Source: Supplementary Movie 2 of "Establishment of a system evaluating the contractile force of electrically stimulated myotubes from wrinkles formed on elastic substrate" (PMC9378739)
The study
The authors culture mouse myotubes (differentiated from satellite cells of the extensor digitorum longus muscle of C57BL/6N mice) on a soft, deformable silicone gel whose surface was hardened by oxygen plasma and coated with Matrigel. They want a simple optical readout of myotube contractile force.

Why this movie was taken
It is part of the calibration of the substrate. Myotubes on day 5 of differentiation were fixed with 1% glutaraldehyde, so they cannot contract by themselves. A flexible glass needle (tip about 5 µm, bending stiffness 465 nN/µm), held in a micromanipulator, was pricked into a fixed myotube to apply a mechanical force; force was calculated from needle deflection. Phase contrast, single panel, no fluorescent marker. No clock or scale bar is visible in the supplied frames, and the frame interval of this movie is not stated. Two bright tapered objects enter the view, one from above and one from below; the text describes only one needle and does not say which object it is or what the other one is.

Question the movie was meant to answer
What happens to the substrate around a fixed myotube, if anything, when an external force is applied to the cell with a needle?

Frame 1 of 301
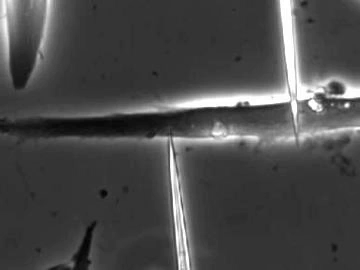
The specimen is a single long myotube, a syncytium made by fusion of satellite-cell-derived myoblasts, lying across the field on soft silicone gel with a stiffened, Matrigel-coated skin. In a living myotube, myosin pulls on actin in the sarcomeres, and the shortening force passes through integrin-based adhesions to the laminin-rich coat and into the gel. Here glutaraldehyde has cross-linked the motors and cytoskeleton, so the cell is a passive strap, probably still bonded to its coat. Any movement should therefore come from outside, which isolates the mechanical link from cell to substrate. In other work, a thin stiff skin on a soft base buckles into wrinkles when compressed, so folds are a plausible response to watch for.

At this moment the system looks mechanically quiet. The myotube is straight and smooth-edged, with no kink where either tapered tool meets it: one tip reaches its lower margin, while the other crosses its full width farther along. Which is the force needle, and whether either has penetrated or merely overlies the cell, cannot be told from one frame. The surrounding gel shows no clear folds, only scattered specks and parts of neighbouring cells, so this serves as the baseline, although a small preload cannot be excluded.

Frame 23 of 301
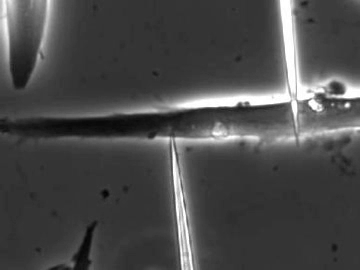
The fixed myotube and the gel beneath it are probably starting to take up an external load. The lower needle first edges slightly backward, away from the upper tool, then steps forward toward it at about frames 15–18, pauses, and begins another step at the end. The upper tool stays still. A speck at the myotube margin follows the needle in both directions, back and then forward, and by a smaller amount so does a speck on the gel just off the margin, while landmarks beyond the upper tool hardly move. That gradient and the shared reversal argue against stage drift and fit the cell and skin being dragged through cell-substrate bonds that survived fixation.

This makes the lower tool the likelier force needle and the upper one perhaps an anchor. Its tip becomes less distinct inside the cell outline, so penetration remains unproven. If the load is real, the segment between the tools should be under mild compression, yet the myotube stays straight and the gel shows no clear folds, so any strain is probably still below the skin's buckling threshold.

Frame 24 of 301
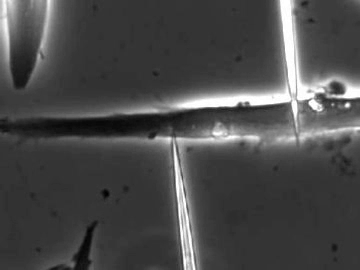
The fixed myotube is now probably resisting the lower needle, and part of the needle's push is reaching the cell and its coated skin. The needle's shaft advances toward the upper tool roughly one and a half times as far as its tip, as expected if the tip is held by the cell while a compliant glass shaft bends. Pivoting of a straight needle could look similar, so this supports loading without giving a force value.

Beside the tip, the speck on the myotube margin and the refractile body in the cell shift slightly the same way, as does a speck just off the margin. More distant gel landmarks barely move and the upper tool stays put. This agrees with local drag through cross-linked cytoskeleton and surviving adhesions, although the smallest shifts are near the detection limit. The myotube remains straight and the gel shows no clear wrinkles, so any compression ahead of the needle is probably still below buckling.

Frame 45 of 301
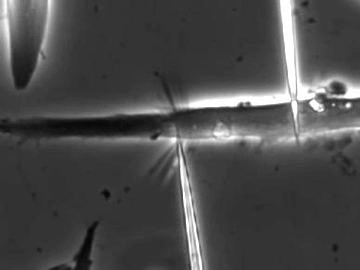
The gel skin now wrinkles as the fixed myotube passes the needle's load into it. After the first push of this interval is held without folds, a second quick push makes oblique folds appear on both sides of the cell at about frame 34, within a frame or two. They then gain only a little while the needle is held, so buckling has a threshold and follows the push. The folds converge on the loaded site and fan backward, away from the push. This suggests that the skin is mainly stretched along the folds behind the needle and squeezed across them until it buckles. The segment between the tools stays straight and unfolded.

The marginal speck moves forward most and the refractile body less. Distant landmarks also edge forward at each push while the upper tool does not, so gentle strain probably reaches far through skin and gel, although a small stage shift cannot be excluded. With its motors cross-linked, the cell is unlikely to be pulling, so external force alone appears sufficient to make folds. The needle might also be pressing the gel directly through or beside the cell.

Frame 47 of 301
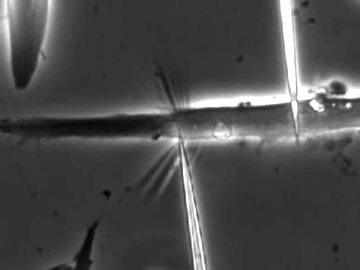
The skin keeps buckling outward as the fixed myotube and its bonded coat take up more of the needle's push. The existing folds lengthen by roughly half on the needle's side, mostly in the last step, while the needle tip advances only a small fraction of that gain. This is what a stiff skin on a soft base should do once past its buckling threshold: extra compression mostly goes into extending and deepening folds. Across the cell, the main fold now runs past a speck it previously just reached, and finer folds join it, so strain is spreading on both sides. Faint, steep folds also appear just ahead of the needle, so compression in front probably contributes.

The marginal speck and refractile body edge forward with the tip, and the shaft again moves farther than the tip, consistent with the gel's resistance rising and the glass bending. The myotube stays straight, with no visible tearing or detachment.

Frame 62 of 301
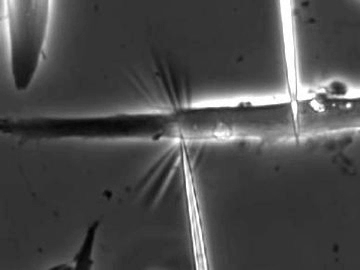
The gel skin recruits new folds as well as lengthening old ones, as the fixed myotube takes up the end of the last push and is then held under a nearly steady load. Most of the change comes in the first few frames, while the needle is still moving; afterward the needle and folds only creep forward, until another push begins in the last frame. The biggest gain is on the side of the cell opposite the needle: faint folds appear early, farther back from the loaded site, then sharpen gradually while the older main folds lengthen and darken. On the needle's side the existing folds lengthen only modestly, and those just ahead become clearer, so compression there is real but weaker.

A stiff skin on a soft base tends to keep a preferred fold spacing, so a widening compressed zone probably adds folds instead of merely broadening the first ones. The needle shaft advances a little more than its tip, while specks at the cell margin and on the gel behind edge forward, supporting elastic drag without obvious slip. The myotube stays straight and intact. Growth across the cell fits load spreading through it and its coat, but the continuous skin could also carry strain beneath it.

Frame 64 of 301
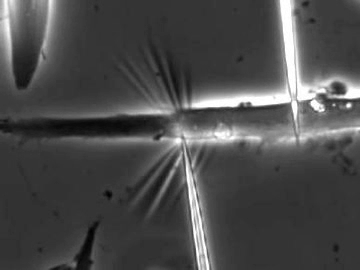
The skin's compressed zone expands farther from the loaded site as the fixed myotube and its bonded coat take up another small push. Folds lengthen on both sides in each step, and growth on the needle's side, modest before, now nearly keeps pace: its main fold gains nearly a fifth of its length while the tip advances only a small fraction of that gain. Fold reach therefore amplifies a tiny displacement, which is what makes it promising as an optical force readout, though no force can be assigned here.

The paired folds ahead of the needle sharpen, and a faint one emerges beside the shaft. The marginal speck follows the tip partway, while the refractile body ahead barely moves, so the cell and skin are probably compressed locally between them. The shaft advances about one and a half times as far as the tip, consistent with further bending of the glass as resistance rises. The myotube shows no tear or release, although small slip at the tip cannot be excluded.

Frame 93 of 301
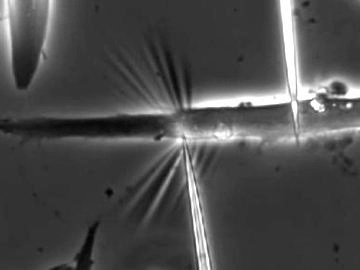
The fixed myotube and the gel skin take up the tail of the last push within the first few frames, then settle into a near-steady, loaded state. As the needle finishes edging forward, the main folds lengthen on both sides, and the far rear fold opposite the needle extends. Ahead of the needle, the short folds sharpen and a further one joins them, so frontal compression is spreading. Afterward, needle and folds barely change.

This hold is informative. The folds do not fade and gain only a little contrast, as expected if the elastic pull of skin and soft base balances the needle, with little adhesion slip or viscous creep over this time. A chemically cross-linked cell cannot maintain them by active tension, so the needle must. A gel speck beyond the rear fold tips moves slightly forward and toward the cell, supporting skin stretch toward the loaded site. The myotube stays straight and attached, but whether the folds are reversible remains untested until the load is removed.

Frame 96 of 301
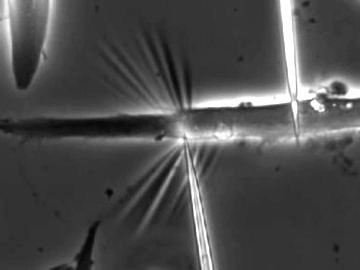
The hold ends: the fixed myotube and its bonded skin take up another push, and the compressed zone expands again. The needle shaft advances roughly one and a half times as far as its tip, consistent with the glass bending against an elastic cell and gel, though pivoting could look similar. Folds lengthen on both sides from the first step, most clearly in the rear group across the cell, where a faint outer fold also becomes clearer. The thin fold beside the shaft extends too, while the short folds ahead change little.

The folds grow along their existing lines, so the skin is probably reusing established buckles as the load rises. This close tracking after a pause supports an elastic response maintained by the needle, not slow creep. A neighbouring cell's tip, near the lengthening folds, shifts slightly forward with the push, suggesting that the skin carries strain beyond the myotube, though the shift is near the detection limit. The myotube remains straight, with no visible detachment; reversibility is still untested.

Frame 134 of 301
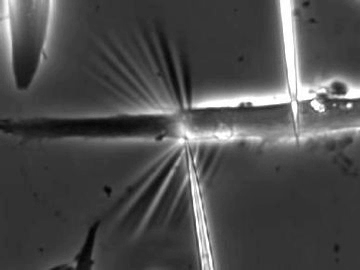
The fixed myotube and gel skin stay under load, and the compressed zone keeps widening at a falling rate. Much of the growth comes in the first few frames, as the needle finishes its last push; after that the folds gain ever more slowly. The main folds lengthen by at most about a tenth on both sides. Opposite the needle, the rear fan reaches farther back and its faint outermost fold sharpens. The thin fold beside the shaft also becomes clearer, while those ahead gain little. The needle and the marginal speck hardly move once the push is over.

The late growth could reflect a very slow further push, since fold reach amplifies tiny displacements, or slight creep in the skin, gel or adhesions under sustained load. A response that decays after each push fits viscoelastic settling, so I was too firm in ruling out slow creep earlier, but these frames cannot separate the two. Any creep is modest, and the myotube shows no sudden slip, tear or detachment.

One dark particle on the needle's side turns and shifts backward, against the push, so it is probably loose or tilted by the nearby fold, and a poor strain marker. Reversibility awaits unloading.

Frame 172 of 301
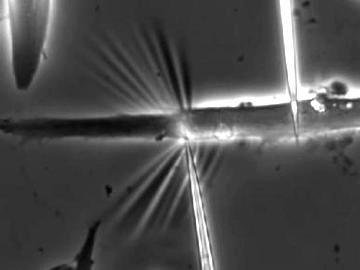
The fixed myotube stays loaded, and the gel skin's folds creep outward gradually, with no sudden step. The thin fold beside the shaft gains most clearly, the main fold next to the neighbouring cell's tip sharpens, and across the cell the rear fan reaches slightly farther back. The needle tip, shaft and marginal speck barely move.

Growth with so little needle motion makes slow viscoelastic relaxation of the gel somewhat more plausible: as a soft base yields, a stiff skin can let its buckles spread. A further push below the detection limit could do the same, and the needle's mount is out of view, so the load may not be constant. If this is creep, fold length would depend partly on how long the force is held, which matters for calibration.

The myotube remains straight and attached, with no visible slip, so its cross-linked body and bonds still appear to bear the load. Reversibility remains untested.

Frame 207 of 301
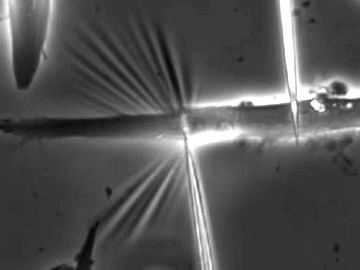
The fixed myotube and gel skin hold their load almost unchanged for most of this interval, then rearrange over roughly its last eight frames. Fold growth had nearly stopped during the hold, so any creep is a decaying settling, not an open-ended flow. The short folds ahead of the needle start to fade first, then disappear, and the fold beside the shaft fades too. The rear folds instead lengthen and sharpen opposite the needle, while the needle-side folds regroup backward, so the load is redirected rather than released.

The needle's end now shows across most of the cell's width, with almost no movement along the cell's axis. A strong phase halo replaces the refractile body at the lower margin, and the marginal speck blurs while distant gel specks stay sharp. This local change suggests vertical motion: the needle has probably lifted the cell margin, perhaps with the skin, drawing radial folds. The tip sliding over or through the cell, or partial detachment there, is also possible. Continued attachment at the tip is no longer certain, and recovery is untested.

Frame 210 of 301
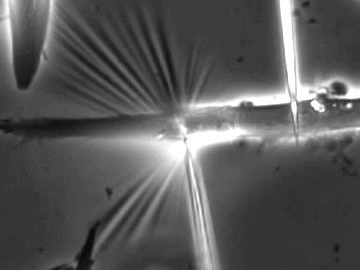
The fixed myotube and gel skin are pulled harder around the needle, and the compressed zone opens into a more nearly radial fan. In the first two steps, the folds opposite the needle lengthen markedly, and fine folds appear ahead of it on that side. The last step adds little, so a quick displacement is followed by near-balance. When a sheet is drawn toward a point, it stretches radially and is squeezed circumferentially, which would buckle it into spokes in front as well as behind.

The needle's far end blurs and tilts slightly backward, its shaft broadens by defocus without clear sideways advance, and the halo spreads behind the tip while distant specks stay sharp. This strengthens the case for vertical motion. Lifting still fits best, because the shaft already lies just over the gel and has more room to rise than to sink, but downward indentation could also draw radial folds. The cell remains continuous, and the long folds show that force still reaches the skin, though local detachment is possible.

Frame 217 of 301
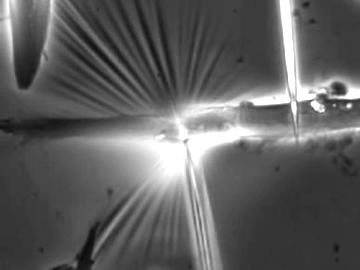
The gel skin is drawn harder toward the needle through the fixed myotube, and its fan of folds becomes more nearly radial. After a near-plateau in which only fine folds near the shaft gain slightly, two quick steps extend the folds ahead of the needle across the cell and fill in more between the older needle-side folds and the shaft. Buckling in almost every direction around one site fits hoop compression of a skin drawn toward a point.

The tip hardly moves along the cell, while the shaft broadens, the halo spreads and a needle-side particle loses contrast. This probably means more out-of-plane displacement, up or down, now tilting skin farther away. Beside the tip, the myotube's far margin loses its clean halo and a contrast boundary sharpens across the cell, suggesting local bending or partial peeling. The cell remains continuous, and the far folds imply that force still reaches the skin. This pattern likely mixes axial and vertical loading, so it is a poorer model of contraction than the earlier one-sided fan.

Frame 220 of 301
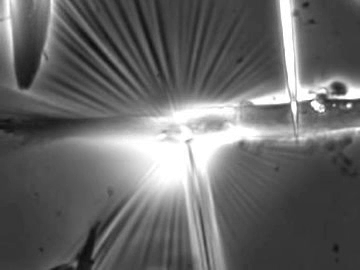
The gel skin now buckles in the last broad sector ahead of the needle, so the one-sided fan is close to a full ring around the loaded site on the fixed myotube. After a first step that leaves only faint traces, a second brings out fine folds on the needle's side, between its shaft and the myotube. A third extends them toward the upper tool, while the folds ahead across the cell also lengthen.

Landmarks behind the needle shift forward while those ahead slip slightly back, so the skin is drawn inward from both directions. Out-of-plane displacement explains this and the radial folds better than forward push alone. The spreading halo and broader, defocused shaft agree, without showing whether the motion is up or down. The new folds lie about a fifth closer together than the rear ones at a similar distance. In buckling theory the spacing is set by the skin's thickness and stiffness relative to the gel, and extra strain mainly deepens the folds (PMC9010416), so a locally thinner skin or different tension along the folds is a likelier cause than their being newly formed.

A smooth sector remains behind the needle, beside the myotube, so the strain is still uneven. The cell stays continuous, but its brightening far margin leaves local peeling possible.

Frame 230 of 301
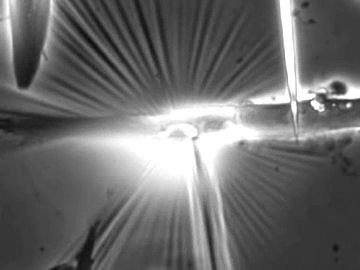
The skin takes up load in two stages around the fixed myotube, and the grip at the needle tip then starts to give. At first the tip moves little, while the fine folds ahead on the needle's side deepen to about twice their contrast and lengthen. Then, in the last two frames, tip and shaft move quickly toward the upper tool by similar amounts, so extra glass bending is not evident. Those frontal folds lengthen strongly and reach under the myotube's edge near that tool.

During this jump, landmarks behind the needle recoil slightly backward and those well ahead hardly move. If the whole cell and skin were being pushed harder, the rear landmarks should have followed the needle. The tip is therefore probably slipping, or some bonds beside it are failing, so that the pulled site itself moves forward. A bright arch that abruptly replaces the fine detail at the tip agrees; it could be a bent or partly peeled piece of cell or coat. The halo spreads backward and specks in the smooth rear sector lose contrast, suggesting a wider area of skin is tilting or leaving focus. Some folds just behind the shaft fade, so strain is redistributed rather than rising everywhere. The long folds across the cell persist, so the skin remains loaded even as the cell-needle contact changes.

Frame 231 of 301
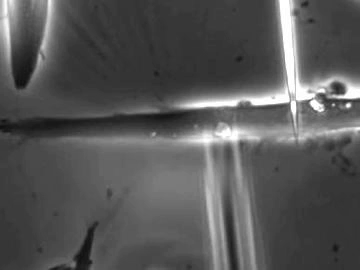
The fixed myotube abruptly sheds most of the needle's load, and the gel skin springs back almost flat within one frame. The ring of folds collapses on both sides, while the needle jumps toward the upper tool, its near-cell part farther than its outer shaft. That is what a bent glass needle should do when its tip loses its hold, so slip or bond failure at the tip is likelier than a controlled withdrawal. Two neighbouring cells' tips spring away from the loaded site, regaining half or more of their displacement, as expected if the skin had been drawn inward.

This is the first unloading test, and it shows largely reversible wrinkling: a fixed cell cannot relax its motors, so removing external force is enough. Recovery is not complete, however. Faint rear folds remain, the refractile body still sits forward of its starting place, and debris ahead of the needle has regained only about a quarter of its shift, from slow gel recovery, residual load or slight permanent creasing.

The myotube is continuous and straight again, with its refractile body and margin restored, so the earlier arch was probably temporary bending or optical distortion rather than extensive peeling. Just before release the tip was the sharpest part of the needle and the shaft grew more defocused away from the cell; now the near-cell part is defocused too. The tip has probably sprung up to join a raised shaft, so the cell margin had been lifted, and the needle now lies above the cell.

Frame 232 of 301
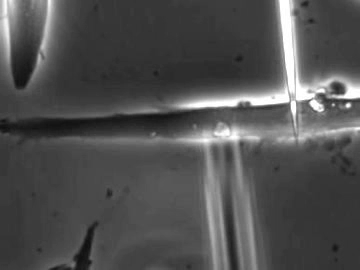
The gel skin goes on recovering, and the fixed myotube is left lying on an essentially smooth surface. The faint rear folds that outlasted the release vanish across the cell, and on the needle's side only a weak trace remains near the neighbouring cell's tip. A gel particle there regains its contrast and the hazy brightening beside the myotube fades, which suggests that tilted skin has flattened back into focus. Frame blending in the video could have left some of the earlier remnant.

In-plane recoil also continues. The refractile body moves back by about a quarter of its remaining shift, and the neighbouring cells' tips and the debris ahead of the needle creep back more slightly, but none has reached its starting place. The folds therefore clear before the in-plane stretch does, probably because the skin falls below its buckling threshold while the soft gel is still relaxing. The needle barely moves, still defocused beside an intact, straight myotube.

This makes wide permanent creasing unlikely. Wrinkles that persisted under load disappear within about two frames, supporting folds that report present force, although the base recovers with a viscous lag and weakened adhesions cannot be excluded.

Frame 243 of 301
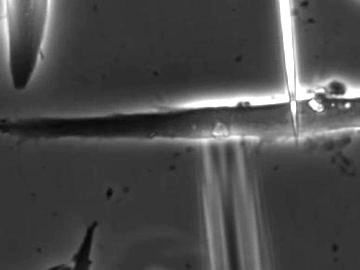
The gel beneath and around the fixed myotube completes most of a slower recovery, and no new folds form, so the substrate now carries little or no load. The refractile body drifts back by most of its remaining shift, and neighbouring cells' tips and the debris ahead of the needle also return by about half of theirs, fast at first and then ever more slowly. A skin that is already smooth but still sliding home fits viscoelastic relaxation of the soft base after the load has gone. A tiny forward offset remains.

Dark specks just off the cell margin behind the needle, hidden at the previous frame, come back into focus within the first half of the interval as the remaining haze fades. The skin nearest the loaded site was therefore probably still tilted or displaced vertically for a few frames, though clearing of the needle's stray light or video smoothing could contribute.

The needle's shaft broadens further while the skin stays flat, which fits a needle rising clear of the cell. The myotube remains straight, continuous and attached.

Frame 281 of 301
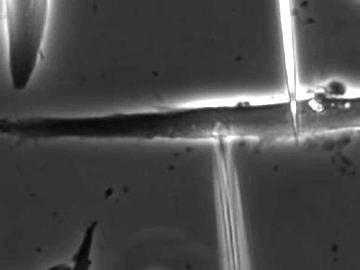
The gel skin stays smooth around the fixed myotube, which is straight, attached and apparently unloaded. After little initial change, the needle's broad, doubled image narrows in three separate stages with pauses between them, and its shaft detail sharpens, so it is probably being lowered stepwise back toward the cell, perhaps for another push. Its image converges beside the refractile body at the lower margin, but contact cannot be judged from above.

The lack of response is a useful control: the needle moves, yet no folds form and nothing is dragged forward. The cell and nearby gel landmarks only finish a last slight backward drift, so the base has by now returned almost to its starting place. This argues that the earlier wrinkles needed mechanical coupling, not merely a needle overhead, and that they were not an optical effect of its halo. The cross-linked cell also makes no folds of its own. Light contact below the buckling threshold would look the same, so this does not yet test whether the cell-skin bonds remain as strong as before the release.

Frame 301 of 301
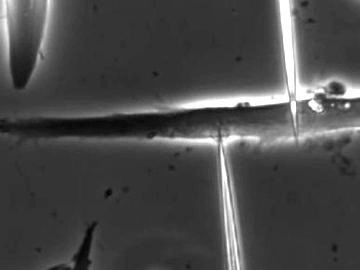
The fixed myotube is probably being touched again by the needle, but the gel skin stays smooth, so any load remains below its buckling threshold. The needle comes down toward focus mainly in one early stretch, when its broad image narrows sharply, and then nearly stops. Its fine dark tip now crosses the lower margin and ends inside the cell outline, where it replaces or hides the refractile body.

The myotube's margin halo thickens behind the needle and bends slightly at the tip, while a margin speck farther back grows darker. The cell edge may therefore be tilting under light contact, although the needle's own halo could contribute. Gel specks and neighbouring cells hold their positions, so no drag through the adhesions is resolved.

The movie ends before any second push. External load on a passive, cross-linked cell was enough to wrinkle the substrate, and release flattened it, but this sequence does not show whether a second loading would reproduce the same folds.

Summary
In a living myotube, actomyosin force passes through adhesions into the substrate. Here glutaraldehyde had cross-linked the motors, leaving a passive strap on a stiff skin over soft gel. Without a stated interval, I use frame numbers. The gel was smooth at frame 1. The needle edged back, then loaded the cell in quick pushes separated by holds. Its first forward steps (15–18, 23–25) dragged the cell margin without folds; the next (33–35) made oblique folds appear at about frame 34. They lengthened with pushes near 45–48, 62–65 and 94–98, each followed by slower, decaying growth, until the needle was simply held (to about 199). Over the next several frames the loading changed, most likely by lifting, and the folds opened into an almost complete ring by 220–230. The tip began to slip at 229–230, and at 231 the load dropped abruptly. Most folds vanished within one frame and nearly all by 232, but cell and gel kept sliding back until about 243, with a faint tail after. The needle was lowered in stages to 301 without wrinkling the gel. The myotube stayed continuous throughout.

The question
External force makes the skin around a fixed myotube buckle into folds radiating from the loaded site, and the folds disappear when the load is lost. The movie answers this clearly as a qualitative result: compare frame 1 (smooth), 34–198 (folds growing), 230 (widest) and 231–243 (recovery). A needle near the cell without wrinkles (281) argues against an optical artefact. The calibration is answered only partly. Fold reach rises with each push, in line with earlier needle and traction work on plasma-hardened silicone (PMC9010416). The needle tilted progressively under load and had its starting tilt again once free, as a bent glass spring should. But I see no force values, the load direction changes after about frame 199, and no second push is shown. Needle contact with the gel itself is not excluded, so transmission solely through the cell is unproven.

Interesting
First, displacement fades with distance but reaches the whole field. By frame 62 the marginal speck near the needle had moved most, the refractile body less than half as far, and landmarks across the gel somewhat less again. They advanced with each push and returned after release, so this is substrate strain, not stage drift. The upper tool hardly moved while cell and gel slid past it, so "anchor" was probably the wrong label; it may only overlie or lightly touch the cell. Beads in cell and gel, with and without adhesion digestion, would show how much force the adhesions carry.

Second, folds and in-plane stretch recover at different speeds. Folds cleared in about two frames, while the refractile body took roughly ten more to return most of the way, and debris ahead of the needle regained only a quarter of its shift at once. Landmarks in the paper's movie of live tetanic myotubes show a similar lag after relaxation, so it probably belongs to the soft gel. I am fairly confident of the lag, less so of its cause. It could make fold length depend slightly on how long force is held; stepped loads held for different times on bare gel would test it.

Third, folds reach neighbouring cells, whose tips recoil at release (231). In living cultures, one contracting myotube might mechanically stimulate others or confuse their readouts. The mechanical link is clear; any signalling is speculation. Calcium imaging of live neighbours during a needle pull, with a bare-gel control, would test it.

